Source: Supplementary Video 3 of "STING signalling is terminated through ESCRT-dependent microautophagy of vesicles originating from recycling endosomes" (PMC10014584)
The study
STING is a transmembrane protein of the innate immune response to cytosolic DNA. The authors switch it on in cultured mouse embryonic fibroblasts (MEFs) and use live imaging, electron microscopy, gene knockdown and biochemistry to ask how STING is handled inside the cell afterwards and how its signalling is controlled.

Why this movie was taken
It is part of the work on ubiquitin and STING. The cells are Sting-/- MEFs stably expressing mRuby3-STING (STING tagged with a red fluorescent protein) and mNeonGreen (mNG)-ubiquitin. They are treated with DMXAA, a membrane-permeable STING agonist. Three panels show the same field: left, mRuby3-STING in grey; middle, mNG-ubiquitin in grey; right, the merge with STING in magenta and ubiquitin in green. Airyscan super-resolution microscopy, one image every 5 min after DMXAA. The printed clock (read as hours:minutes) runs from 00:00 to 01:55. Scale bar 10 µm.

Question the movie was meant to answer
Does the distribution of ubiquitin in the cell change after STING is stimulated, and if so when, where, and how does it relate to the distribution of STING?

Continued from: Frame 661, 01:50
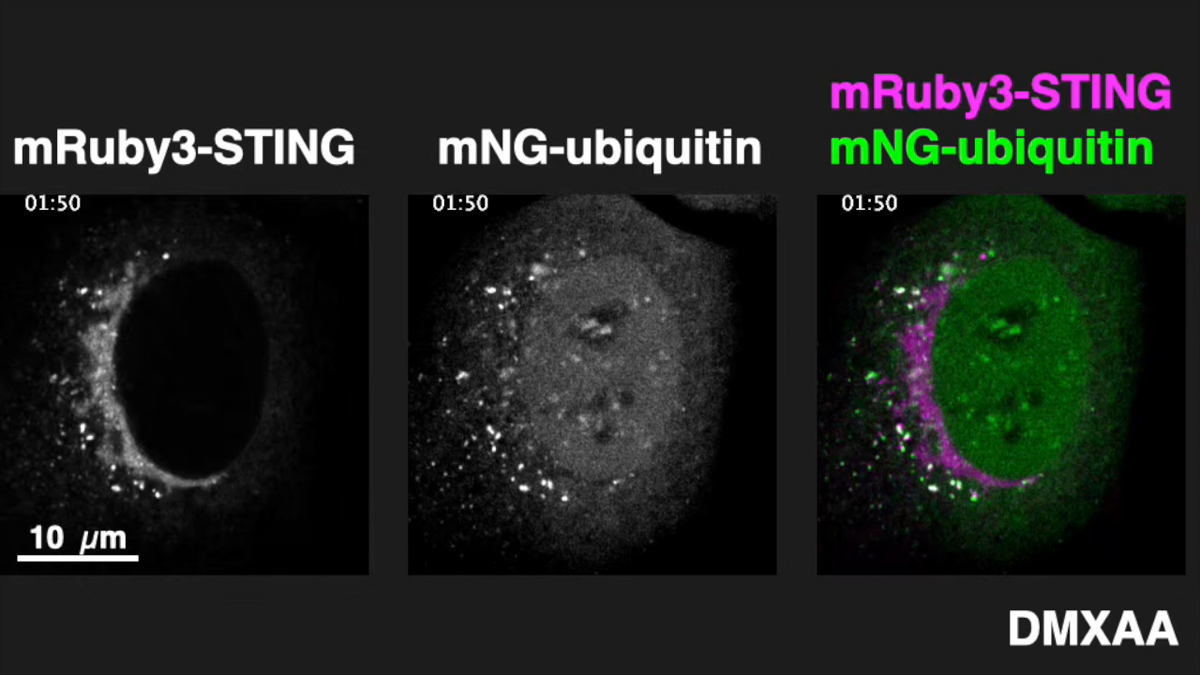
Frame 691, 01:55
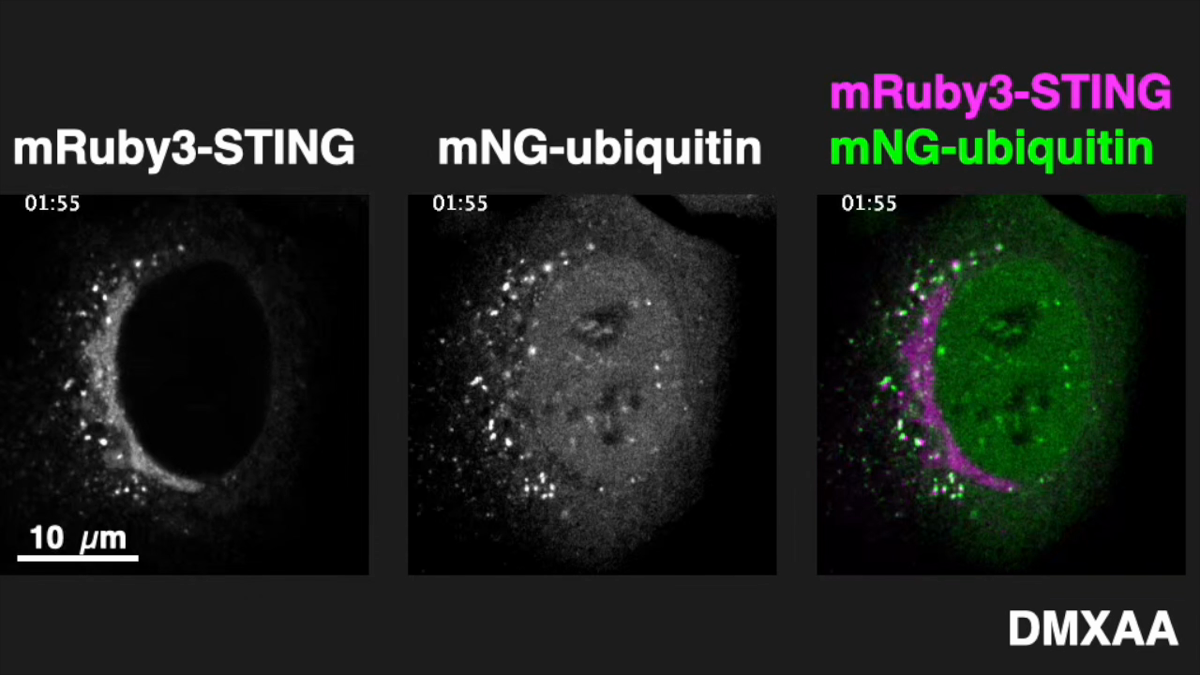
By 01:55, ubiquitin conjugates line the outer side of the Golgi-like compartment almost end to end, mostly on separate STING-containing bodies, with a few small double-positive spots within the STING ribbon and at its lower tip. A chain of mNG-ubiquitin puncta now curves around the upper nuclear flank. Many match mRuby3-STING puncta, including some near the upper margin, where the two signals sat side by side at 01:50. The spots within the ribbon could be exit domains, or endosomes pressed against it. Below the ribbon, the row of double-positive bodies gives way to a tight group of small puncta, so such clusters probably form and disperse as endosomes move and dock. The ribbon is smooth and continuous but still narrow, a dim crescent within about 3.5 µm of the nucleus, without general ubiquitin enrichment.

Over the whole movie, STING concentrates beside the nucleus within 10 min, while ubiquitin meets it clearly only from about 45–60 min, at post-Golgi-like bodies; about 80% of the brighter ubiquitin puncta now meet a STING peak, against about 32% expected by chance. That order fits ubiquitin-dependent delivery to lysosomes, but these frames cannot show that STING itself is ubiquitinated. Total STING signal has fallen to under half its early peak, through degradation, bleaching or both.

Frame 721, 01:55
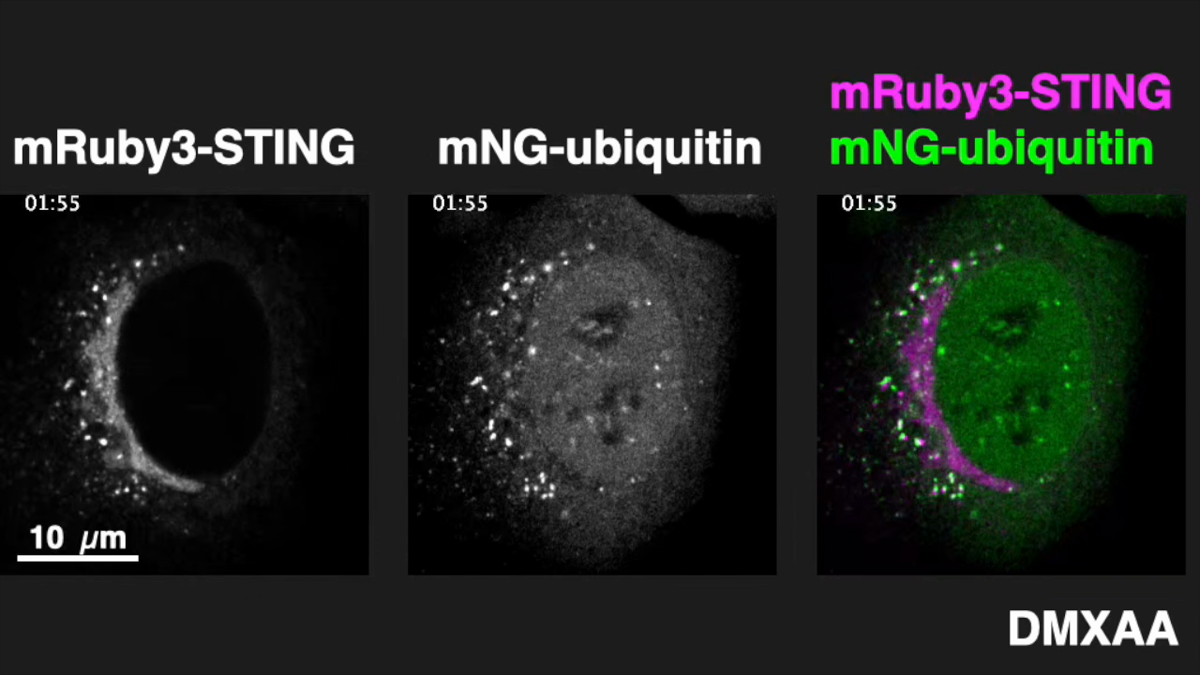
The cell has not moved on: the clock still reads 01:55, so this is the same time point held on screen. The apparent stillness of the STING ribbon and the ubiquitin-positive bodies therefore does not show that trafficking has stopped or that these bodies are stable.

The movie ends with a STING crescent still beside the nucleus and ubiquitin-rich bodies around it, so lysosomal clearance remains untested here. In other work on DMXAA-treated mouse macrophages, STING is almost undetectable by 4 h, and blocking the ubiquitin-activating enzyme prevents that loss (PMC10267698), so the main disposal step may lie after this movie ends. Golgi, recycling-endosome and lysosome markers would identify these bodies, and isolating STING to test it for attached ubiquitin would show whether STING itself is modified in these cells. An untreated cell imaged in the same way would show how much of the ubiquitin gathering, and of the fall in STING signal, depends on DMXAA.

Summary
STING rests in the ER until a ligand binds it. In other work, activated STING signals at the trans-Golgi, moves to recycling endosomes, where it gains ubiquitin chains, and is then degraded by lysosomes with the help of ESCRT (PMC12702679). Here, mRuby3-STING begins in the ER network and nuclear envelope, with mNG-ubiquitin diffuse through cytosol and nucleus (00:00). STING gathers into Golgi-like ribbons beside the nucleus by 00:05–00:10. ER signal across the nucleus falls to under half by 00:30 and about a quarter by 00:50, while the ribbons stay bright through 00:45. Ubiquitin puncta overlap STING no more than chance through 00:30, and only ambiguously at 00:35–00:40. From 00:45 the overlap is clearer, and it holds for the rest of the movie. The strongest puncta brighten nearly threefold between 00:30 and 01:40, then level off, while diffuse nuclear ubiquitin stays roughly steady after 00:40. Meanwhile the STING compartment flattens from about 6–7 µm out from the nucleus (00:25–00:45) to under 4 µm (01:15). Total STING signal ends at less than half its early peak. Degradation, bleaching or focus could contribute: after 00:50 the remaining ER signal fades almost as much as the compartment.

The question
Ubiquitin's distribution does change after STING stimulation. It moves from mostly diffuse with scattered puncta (00:00) to bright puncta on the STING side of the nucleus, convincing from 00:45–01:00 and strongest at 01:40–01:55. It lags STING's arrival at the Golgi-like compartment by about 35–50 min. It then marks small STING bodies, most prominently at the outer side of that compartment, with some spots inside it, while the ribbon as a whole is not enriched (01:30, 01:55). At the end about 80% of the brighter ubiquitin puncta meet a STING peak, against about 32% by chance. The movie clearly answers when and where in this cell. It only partly explains the relation: no organelle markers identify the bodies, no untreated cell shows dependence on DMXAA, and overlap cannot show that STING itself is ubiquitinated. Other evidence helps. Another movie of this study shows STING beside the nucleus increasingly overlapping transferrin receptor over 2 h, so some of the bodies, and even part of the Golgi-like compartment, may be recycling endosomes. In macrophages, DMXAA causes STING itself to gain ubiquitin, and STING–ubiquitin puncta often carry the ESCRT protein HRS (PMC10267698).

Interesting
A ubiquitin focus without STING appears in the large nucleolus at 01:00, is bright by 01:05, and becomes several spots by 01:40. Nucleolar aggresomes formed under protein stress contain conjugated ubiquitin (PMC6497782), so this could be a stress response, or an effect of light or tagged ubiquitin. I am confident it appears, unsure why. Test: image untreated and STING-null cells with nucleolar and proteasome markers.

STING bodies differ in ubiquitin content, and in some the two signals lie side by side (01:25, 01:45). A fixed misalignment of the channels is unlikely, because the offsets point different ways and average close to zero. Ubiquitin-rich sorting domains, different maturation stages, or movement between channel exposures remain possible. My confidence is low. Test: simultaneous two-channel imaging with clathrin and ESCRT markers, and correlative electron microscopy.

The STING-rich Golgi-like compartment changes from looped clumps (00:30) to a smooth crescent against the nucleus (01:55), mostly between 00:45 and 01:15, just as ubiquitin starts to gather. STING may leave some cisternae first, or the Golgi itself may be reshaped as the cell outline draws in. I am fairly sure of the change, but not its cause. Test: volume imaging with cis- and trans-Golgi and recycling-endosome markers, with and without DMXAA.

